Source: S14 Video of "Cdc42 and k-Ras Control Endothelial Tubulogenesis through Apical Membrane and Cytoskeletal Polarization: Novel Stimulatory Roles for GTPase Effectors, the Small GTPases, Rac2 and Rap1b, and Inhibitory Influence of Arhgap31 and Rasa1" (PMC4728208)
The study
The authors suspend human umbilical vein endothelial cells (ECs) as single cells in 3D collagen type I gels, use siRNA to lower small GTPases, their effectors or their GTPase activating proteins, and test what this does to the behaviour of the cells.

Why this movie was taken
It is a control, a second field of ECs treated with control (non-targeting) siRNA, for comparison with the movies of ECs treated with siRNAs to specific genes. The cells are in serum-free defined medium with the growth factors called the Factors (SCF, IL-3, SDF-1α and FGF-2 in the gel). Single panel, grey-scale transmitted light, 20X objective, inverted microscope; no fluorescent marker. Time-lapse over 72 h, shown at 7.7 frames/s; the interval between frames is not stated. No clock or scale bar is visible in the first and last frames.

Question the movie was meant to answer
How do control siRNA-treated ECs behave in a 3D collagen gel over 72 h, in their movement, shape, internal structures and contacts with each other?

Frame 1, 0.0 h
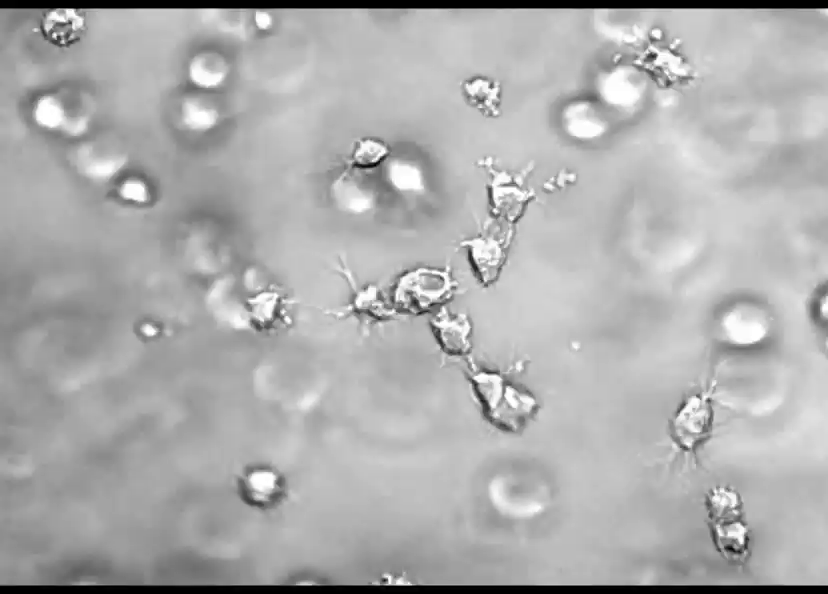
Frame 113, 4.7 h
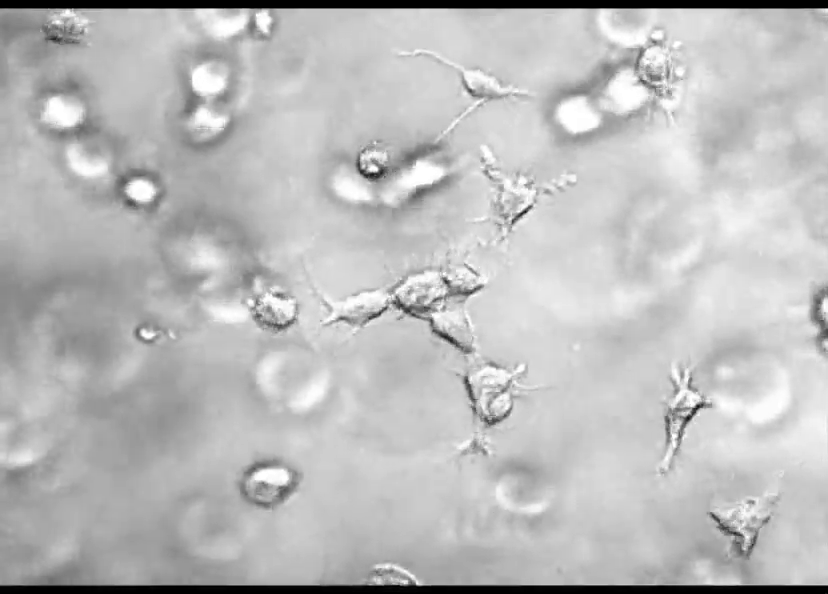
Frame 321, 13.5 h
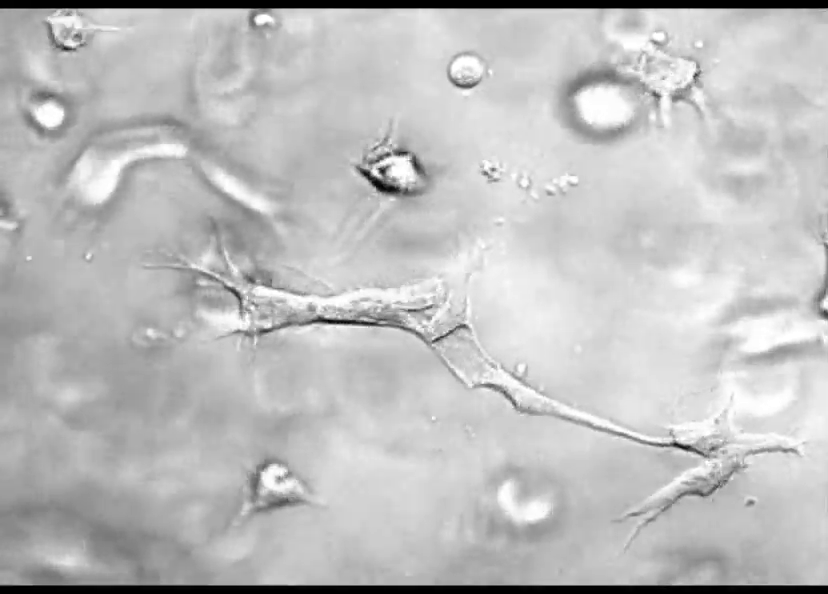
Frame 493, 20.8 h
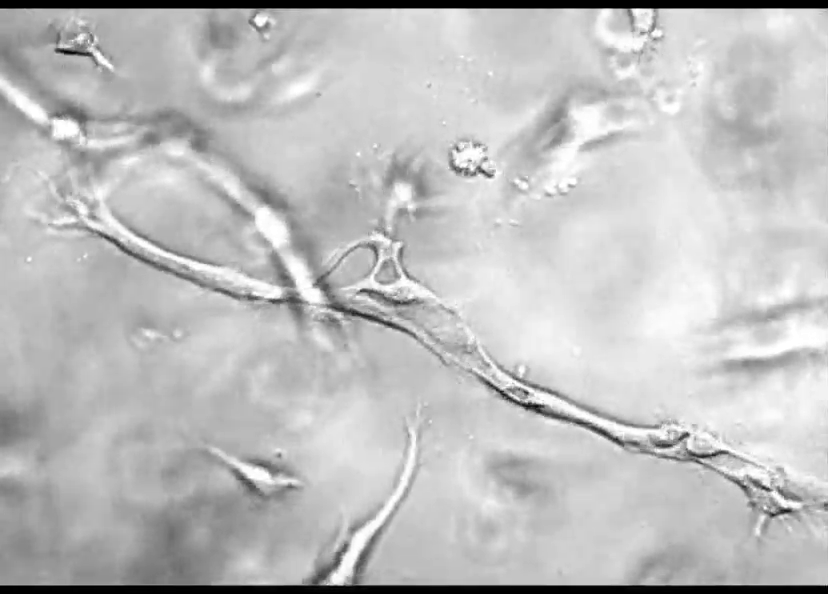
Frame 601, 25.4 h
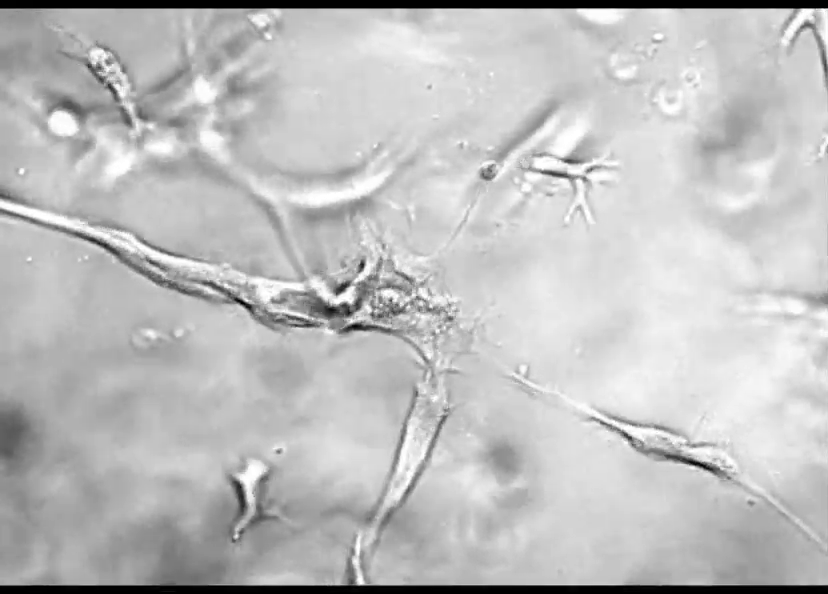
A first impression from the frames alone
Debris next to the hub stays almost still while tensed cords and sheets sweep past it. Seen: a tiny particle just right of the lowest chain cell at 0 h keeps nearly the same position in the close-ups for at least 50 h while cord, sheet and arm borders form, move sideways and retract around it. Beads above the hub and specks to its left also barely move, even when the upper arm becomes a cable near the beads after 62 h. Inference: cells embedded in intact collagen and pulling hard would be expected to drag nearby debris, and a cord moving sideways would have to cut matrix. Near-stillness with broad, thin, concave-edged sheets suggests that the in-focus network lies at an interface (gel-plastic or a cleft) or in a space already cleared of collagen. Either would change how far this field represents 3D lumen formation.

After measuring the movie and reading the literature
Debris holds position as vessel cells move past
Specks beside a forming vessel network stay within a few pixels of their places for days while cell cords sweep past, in this film and in another control film, which fits debris lodged in a soft collagen gel and gives no good reason to think the cells were lying on plastic.

The tests that would settle depth, a z-stack, the focal height and a view of the collagen, do not exist for this movie. What follows rests on two-dimensional tracking of debris.

The reader noticed that specks around the hub hardly move while endothelial cords and sheets pass, and suggested that this control network might lie on plastic or in a cleft. The first part is largely right; the second is not supported.

All debris shares shifts of about 10 px, which are field movement. After aligning on a debris cluster left of the hub, specks stay sharp and in place in successive median images from 3 to 72 h. Late in the movie 8 of 11 marks stay within about 4 px; the other three are defocused or poorly matched.

The stillness may not be absolute near the hub. Between 27 and 28 h the right-hand cord joins the hub. The particle at this border moves 4.3 px hubward and a free speck further out 2.1 px, while four of four far references move 0.2 px or less in that direction. Both go partly back by 40 h, and a second tracker sees the step. Against this, three of five nearer marks do not follow, both steps lie within the 95% range of that particle's own steps, and one far reference moves 2.1 px at 33 h. I call the pull likely but unproven; its cause is untested.

Some out-of-focus cells have bright cores with dark rims while others have dim cores with bright rims. I infer cells on both sides of the focal plane, which argues against a floor. The methods give no height.

Stillness is not special to this field. In the other control movie seven of nine seeds could be followed, each varying by 0.3-1.4 px, with cords passing. In the RhoA movie three clean marks move 5-8 px. In the Rasip1 movie one of nine seeds is clean, unmoved to about 45 h.

An ordinary explanation suffices. The paper says these cells dig matrix-free tunnels that serve as conduits for remodelling, and a review of the same assay says networks then migrate in them without MT1-MMP. Bead tracking around endothelial sprouts in collagen finds only 1-6 µm of displacement. Debris lodged in the gel should look almost still. Collagen is not visible, so tunnels here are inferred.

The paper reports no debris tracking in its text or in the four figures viewed. Novelty and interest are low.

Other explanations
1. Network at the gel-plastic interface (about 13%). For: debris nearly still; broad thin sheets; many cells in one plane at 0 h; 3 of 5 nearer marks do not move hubward. Against: 2 marks move hubward and partly back; opposite defocus classes; stillness also in another control field, although that field's depth is unknown too. 2. Large cleft or liquid cavity around the hub (about 5%). For: cords sweep sideways freely. Against: loose debris would drift; it stays in focus and in place for days. 3. Optical dirt (under 1% for S14 debris). Against: it shares field shifts and changes focus. One S1 speck is nearly motionless (MAD 0.08-0.09 px), so dirt is not excluded there. Separate question, not part of that sum: are the excursions tracking or refocus artefacts? About 30%. For: they lie inside the p95 of step noise; a bright border adjoins the hub particle. Against: two trackers agree, the free speck moves the same way, and the far references are still at that step.

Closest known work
Nearest opened: PMC6946139 (passages): HUVEC sprouts in 1.5 mg/mL collagen with beads; matrix displacements of 1-6 µm oriented toward the sprout base. Same: small matrix movement toward pulling cells. Differs: invasion from a dense layer, fluorescent beads, hours, 3D light sheet. PMC9441561 (passages): review of the same Factors assay; once tunnels form, EC tube networks migrate and remodel in them independently of MT1-MMP. Same: explains sweeping cords without new cutting. Differs: no particle tracking in passages read. What is left as new: only that passive debris in this 72 h assay shows it, a detail. Abstract only: PMC3338483 (stiffening near rigid supports in Matrigel), PMC3316584 (3D bead traction). PMC2714200 (Blood 2009 tunnels) could not be opened.

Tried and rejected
Raw-frame tracking ran onto cords after the 43-47 h shift, replaced by registration and fixed templates. Hub-particle tracks after about 41 h discarded (border overlap). Step-MAD noise returned NaN, replaced by 2-h step distributions. The 22.5-24.5 h vs 25.5-27 h shift of the hub particle (2.0 px away from the hub) is not used: the free speck moved only 0.3 px and a border lay on the particle. Two searches gave no direct match.

